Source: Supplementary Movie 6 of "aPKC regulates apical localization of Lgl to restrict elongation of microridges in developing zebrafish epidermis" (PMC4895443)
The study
The authors ask whether the cell polarity regulators aPKC and Lgl affect microridges, which are actin-based protrusions on the apical surface of cells of the periderm, the outermost layer of the epidermis. They image the head periderm of zebrafish embryos in which these proteins are reduced or overexpressed.

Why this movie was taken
It is part of a live comparison of microridges in wild-type and aPKC-deficient embryos. This one is an apkc morphant (aPKC lambda knocked down with an antisense morpholino), filmed from 19 to 22 hours post fertilization in an anaesthetised embryo. Peridermal cells express LifeActRFP in clones, which labels F-actin (shown in white on black). It is a single panel: a 100 x 75 pixel area cropped from Supplementary Movie 5 and enlarged 3.2 times. Confocal stacks were taken every 12 min; playback is 6 frames per second. No clock or scale bar is visible in the two frames checked.

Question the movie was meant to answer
How do the F-actin structures at the apical surface behave over these hours when aPKC is reduced, in shape, size, number and position?

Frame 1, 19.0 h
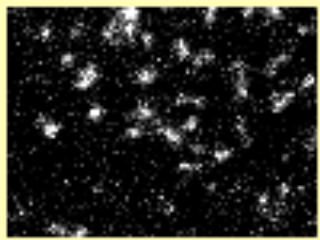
This periderm cell is building actin-based protrusions on its apical membrane, the surface facing outward. In other work on zebrafish skin, branched, Arp2/3-dependent F-actin supports finger-like pegs that join and lengthen into microridges, helped by actomyosin contraction of the apical cortex. Mature ridges form a labyrinth thought to hold mucus and protect the surface. In many epithelia, apical aPKC phosphorylates Lgl and displaces it from the membrane, while Lgl opposes aPKC (PMC11996676); this mutual antagonism sets the apical domain's identity. Knocking down aPKC lambda therefore asks whether that balance also controls how far the protrusions grow, and whether they do so by extending or by joining.

At 19 h the protrusions are at an early, mixed stage. LifeAct marks separate F-actin assemblies, many still compact and peg-like, others already drawn out into short, crooked rods, as in the close-up. Uneven brightness along these rods could mean recently joined pegs or simply uneven actin density; one frame cannot decide. Wide actin-poor gaps separate most structures, and no ridge network exists yet. The faintest links between neighbours are near the noise, so I would not call them connections. The study's wild-type cell begins at this age with a similar mix of similar lengths, so reduced aPKC has not yet visibly changed the protrusions.

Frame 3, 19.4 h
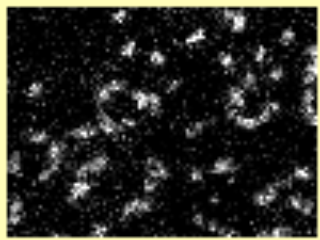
This periderm cell is reorganising its apical actin faster than the 12-minute sampling can follow, so almost no peg or rod can be traced with confidence from 19.0 to 19.4 h. The cell itself shifts in the first 12 minutes, by nearly a tenth of the field's width, and less in the next. Neighbouring structures do not keep their arrangement even when that shift is allowed for, so drift alone does not explain the change. Rapid actin assembly and disassembly, with flow of the cortex, probably contributes.

A few longer F-actin assemblies are now conspicuous: a broken ring and a cup-shaped arc, both beaded, alongside short rods and compact pegs. The beads fit pegs lining up and partly joining, as in other work on ridge formation, but I did not see any particular pegs fuse. A thin arc present midway is not recognisable at the end, so such arrangements may be short-lived. Actin-poor gaps remain wide, and there is still no stable ridge network. The study's wild-type cell loses its arrangement just as fast at this age, so this turnover is not itself a sign of aPKC loss.

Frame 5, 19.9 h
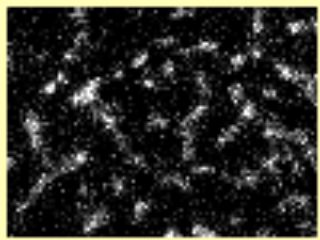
This periderm cell now holds more of its apical F-actin in elongated assemblies, so the balance is moving from pegs toward short ridges. The broken ring and the cup are gone by 19.6 h, when a beaded, gently curved strand is present. By 19.9 h there are several long forms: a fairly continuous rod, an oblique strand trailing from a dense actin cluster, and a kinked chain. Many compact pegs remain, with about half of all structures still very short, so the shift is partial.

The strands are beaded and often dimmer between their beads, which fits pegs joining end to end through thinner actin bridges. Growth from one end is also possible: the dense cluster has a plausible, displaced counterpart at 19.6 h carrying only a short stub where the oblique strand now runs. I cannot follow the other strands from one time point to the next. The cell's outline moves only a little in this interval, so the ring and cup were probably dismantled or reshaped, not carried away. Lengthening would fit aPKC normally restraining elongation. In the wild-type cell of the same age pegs and short rods prevail too, and the difference is still small.

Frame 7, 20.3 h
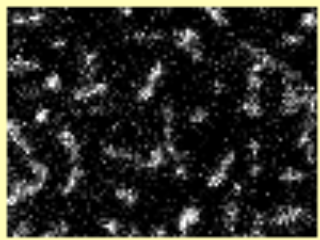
This periderm cell keeps remodelling its apical F-actin, and here the lengthening is not a steady climb. At 20.1 h long, fairly continuous strands are prominent, including a thin oblique one with a hooked end and dense clusters that taper into thin tails. By 20.3 h somewhat more of the structures are again short rods and pegs, although a hooked strand, a beaded wavy strand and a faint arc with a dense end remain. The setback is modest: about half the structures are very short, against nearly 40% at 20.1 h, and their average length falls only slightly.

The tapering tails fit actin growing out from a dense peg, while beaded strands still fit pegs joining; I could follow neither process through time. One rod at 20.3 h may be a surviving piece of a longer strand seen nearby at 20.1 h, which would mean strands also break. Short-lived strands would suggest that filaments or peg links are not yet stabilised, probably by crosslinking or cortical contraction. The LifeAct signal is equally strong at both times, so the breaks are not a dimming effect. Wide gaps persist, with no connected network.

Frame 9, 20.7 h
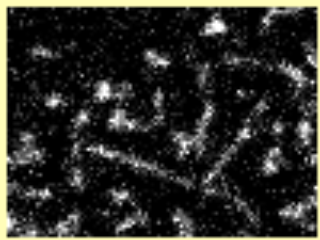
This periderm cell again gathers apical F-actin into long assemblies, and these are the straightest so far. At 20.5 h a nearly continuous strand runs beside a dense, branched actin cluster. By 20.7 h a long oblique strand occupies roughly that region, and two thinner strands point toward its far end without clearly joining it. The first strand may have reoriented and lengthened, but its tilt and surroundings changed too much to be sure.

Straightness would fit bundled filaments, or strands pulled taut by cortical actomyosin, though neither is tested here. The converging trio is not junctional actin: the field lies well inside a single cell, whose brighter, thicker border runs about a third of the field's width away at its nearest. These strands therefore belong to the cell's apical surface or the cortex just beneath.

Dense clusters persist as a class, one now carrying a curved tail, so peg joining and outgrowth both remain possible. Long forms at consecutive time points strengthen the case for recurrent elongation, but not for individual ridges being stable. The wild-type cell of this age has only an occasional long strand among its pegs and short rods, so the contrast expected if aPKC restrains elongation is starting to appear.

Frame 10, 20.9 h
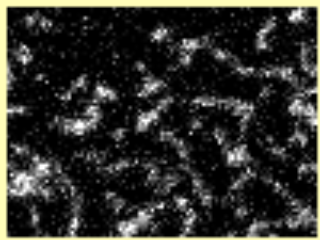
This periderm cell has replaced its straight strands with bent, beaded ones within a single 12-minute interval. The long oblique strand and its two converging partners are no longer recognisable. The cell's outline has hardly moved, so they were not carried out of view with the whole cell; they were dismantled, or reshaped by flow within the cortex. Tension or bundling, if it straightened those strands, did not hold them.

Long forms continue to appear. The cell now shows a wavy chain, a sharply angled strand and an oblique beaded strand, with gaps or dim stretches between beads that fit incomplete peg joining. Thus the long class persists while its members change, probably because actin turnover and cortical movement outpace stabilisation.

A broad, dense F-actin patch also lies near where a dimmer one sat at 20.7 h. It may have gained actin or gathered neighbouring pegs, but its identity is uncertain. There is still no connected network.

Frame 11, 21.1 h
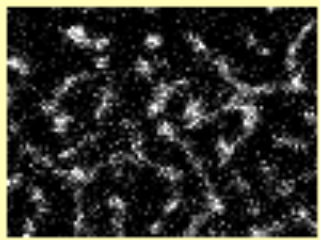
This periderm cell now has neighbouring apical F-actin strands that meet, the clearest sign so far of linking. The wavy chain, the angled strand and the oblique beaded strand from 20.9 h all have possible counterparts at 21.1 h, in the same relative order but displaced and reshaped. The resemblance is suggestive only, because the fine arrangement matches no better than between unrelated times. It cannot show that particular strands survive 12 minutes.

The secure change is in how the strands connect. At 20.9 h the chain and the angled strand are separated by a clear gap; at 21.1 h strands in that part of the cell meet at a branch, and the angled strand's free arm reaches a dense cluster. If these are the same strands, cortical movement may have brought them together while new actin bridged them, though simple contact or a new set of strands would look similar.

Elsewhere the broad dense patch is no longer recognisable, so it had not stabilised. Linkage is local, and many pegs remain separate.

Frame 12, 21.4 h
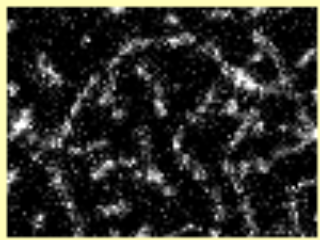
This periderm cell now has apical F-actin strands lined up end to end over a much longer distance, although the line is not continuous. At 21.4 h a series of beaded segments forms a broad arch, ending in a dense, thickened segment, with gaps still separating several pieces. This fits short strands aligning before they join, probably drawn together by cortical flow or contraction. The arch lies well inside one cell, away from its border, so it is surface or cortical actin and not a cell junction.

The wavy chain has a plausible counterpart in the thickened arm of this arch, so its actin may have persisted and become denser. A long oblique strand below also has a possible counterpart, in more separate beads. The branch from 21.1 h is no longer clear: a rod resembling part of the angled strand now lies apart, so that linkage may have been contact or a reversible bridge, not a stable fusion. Very short structures are now about a third of the total, down from roughly half at 21.1 h, so pegs are giving way to strands even though many strands are still broken into beads.

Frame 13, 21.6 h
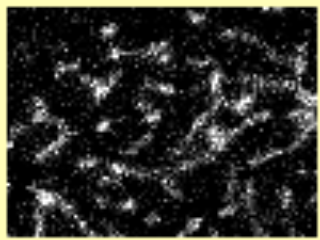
This periderm cell has taken apart the long arch within 12 minutes while building other long assemblies, so end-to-end alignment does not commit pieces to becoming one ridge. Where the arch ran, only short rods, a Y-shaped cluster and a pair of dense clusters joined by a thin actin thread remain. That thread could be a bridge forming between pegs or the last link of a strand coming apart. The cell's outline barely moves, so the arch was dismantled or reshaped within the cortex and not shifted out of view.

Deeper in the field, where there were separate rods and pegs, a nearly continuous beaded strand now sweeps past a dense cluster, with a second strand beside it. Local joining is a likely source, though I cannot match the individual pieces.

One oblique strand at the field's edge may persist and reach farther than at 21.4 h, by growth or by gaining pegs, but the same place could hold a new strand. Despite the turnover, average length is as high as at any earlier time, so the cell replaces the long assemblies it loses.

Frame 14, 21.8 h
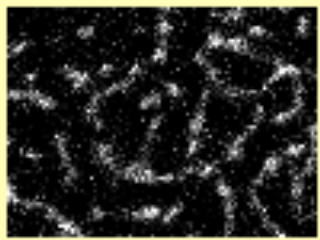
This periderm cell now draws more of its apical F-actin into curved strands that partly enclose actin-poor patches of membrane, the closest approach so far to a ridge labyrinth. On one side, beaded strands outline an almost closed loop; beside it, a dense crest continues through a thinner bend into a second dense end, forming a hook. Faint beads nearly connect the two, probably as peg links still filling with actin, though contact alone would look similar.

Some pieces may have survived the 12 minutes. The strand sweeping across the deeper field, its neighbour, and the dense cluster with an oblique tail have possible counterparts in similar order, but the tail is steeper and the cluster less massive. That would fit actin spreading from a cluster into a strand, or cortical movement reshaping both; most of the field cannot be matched. The long edge strand has at best a bent counterpart.

Very short structures are now the smallest share so far, under a third. Gaps and isolated pegs remain, so this is partial linkage, not yet a network.

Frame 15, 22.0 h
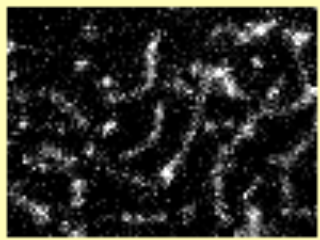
This periderm cell ends the movie with much longer apical actin strands than it began with, although not longer on average than at 21.8 h. Joining is well suggested here. At 21.8 h the hook's lower end, an oblique strand and a steeper strand deeper in the field lay separately; by 22.0 h their plausible counterparts form one long, sinuous ridge, with thin actin across the former gaps. Similarly, two neighbouring strands now appear as one bent strand. I infer new actin bridging pieces brought together by cortical movement, though 12-minute sampling misses the contact itself. In another morphant cell at 21 h, filmed every 30 s by the same study, ridges come into contact and become continuous.

The hook seems to have opened as its end linked, while the almost closed loop broke apart, so enclosure is not lasting. Its lower side may have condensed into the dense arch nearby. The broad basal arc has largely gone, so disassembly continues alongside joining.

Over three hours, with aPKC reduced, the average F-actin structure in the field about doubled in length, while pegs still coexist with repeatedly remodelled ridges. The study's wild-type cell of the same age shows no such lengthening.

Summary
Periderm cells build apical F-actin pegs that, in other work, join and lengthen into microridges with the help of cortical contraction. Here, on the apical surface of a single cell with aPKC reduced, F-actin began at 19.0 h as mostly compact pegs and a few short rods, much as in wild type. Longer beaded strands appeared from 19.4 h, but individual ones came and went: at 20.3 h very short structures were again about half of the total, and at 20.9 h bent strands had replaced the straight ones of 20.7 h. From 21.1 h neighbouring strands sometimes met or lined up, although the arch of 21.4 h had come apart by 21.6 h. By 22.0 h the cell carried several long, fairly continuous ridges, including a sinuous one probably made from separate strands, alongside remaining pegs. Elongation thus seems to be the net result of reversible linking and loss, with actin turnover and cortical movement probably driving both. No stable network formed.

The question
Largely answered for this cell. Under reduced aPKC, average length about doubles between the first and last three time points, unevenly, and very short structures fall from roughly 60% to about 35%. Their number stays near 30 to 40, so the total length of F-actin structures also roughly doubles: joining alone would lower the number without adding length, so new actin must be added too. Shape and position change within most 12-minute intervals, and few structures can be matched better than chance. The cell's outline moves mainly in the first interval, so later changes are remodelling or flow within the cortex. Joining is best suggested between 21.8 and 22.0 h, but is inferred.

The companion wild-type cell, at the same ages and sampling, remodels just as quickly but shows no net lengthening. Reduced aPKC is therefore associated with longer structures, not obviously with faster turnover. This fits other work, in which aPKC restricts microridge elongation by controlling apical Lgl and non-muscle myosin II (PMC6704121). Nothing here reports Lgl or myosin, and one cell per condition cannot prove cause. Without a scale bar, lengths are relative.

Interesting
1. Neighbouring ridges in the middle of the field curve roughly in parallel at 22.0 h, with actin-poor membrane between them. Cortical tension or flow, or local competition for actin regulators, could align and space them. Confidence is low to moderate, from one small field. Test: measure orientation and spacing across whole cells, with and without myosin II inhibition.

2. Dense F-actin clusters often sit on or at the ends of thinner strands (21.6 and 22.0 h). They could be nucleation sites feeding strands, or pegs just captured by them. I am fairly sure of the pattern, not of its cause. Test: photobleach or photoconvert actin in clusters, imaging every few seconds, with an Arp2/3 marker.

3. Ridges get longer on average although their arrangement is lost between 12-minute frames, so reduced aPKC may shift the balance of joining over breaking before ridges are stable. In other work plakins are needed for pegs to coalesce, and keratins, largely absent from pegs at 19 h, stabilise ridges later (PMC7535935). Confidence is low, because joining and breaking events fall between frames. Test: image every 30 s in both genotypes, count joins and breaks per ridge, and follow a periplakin reporter.

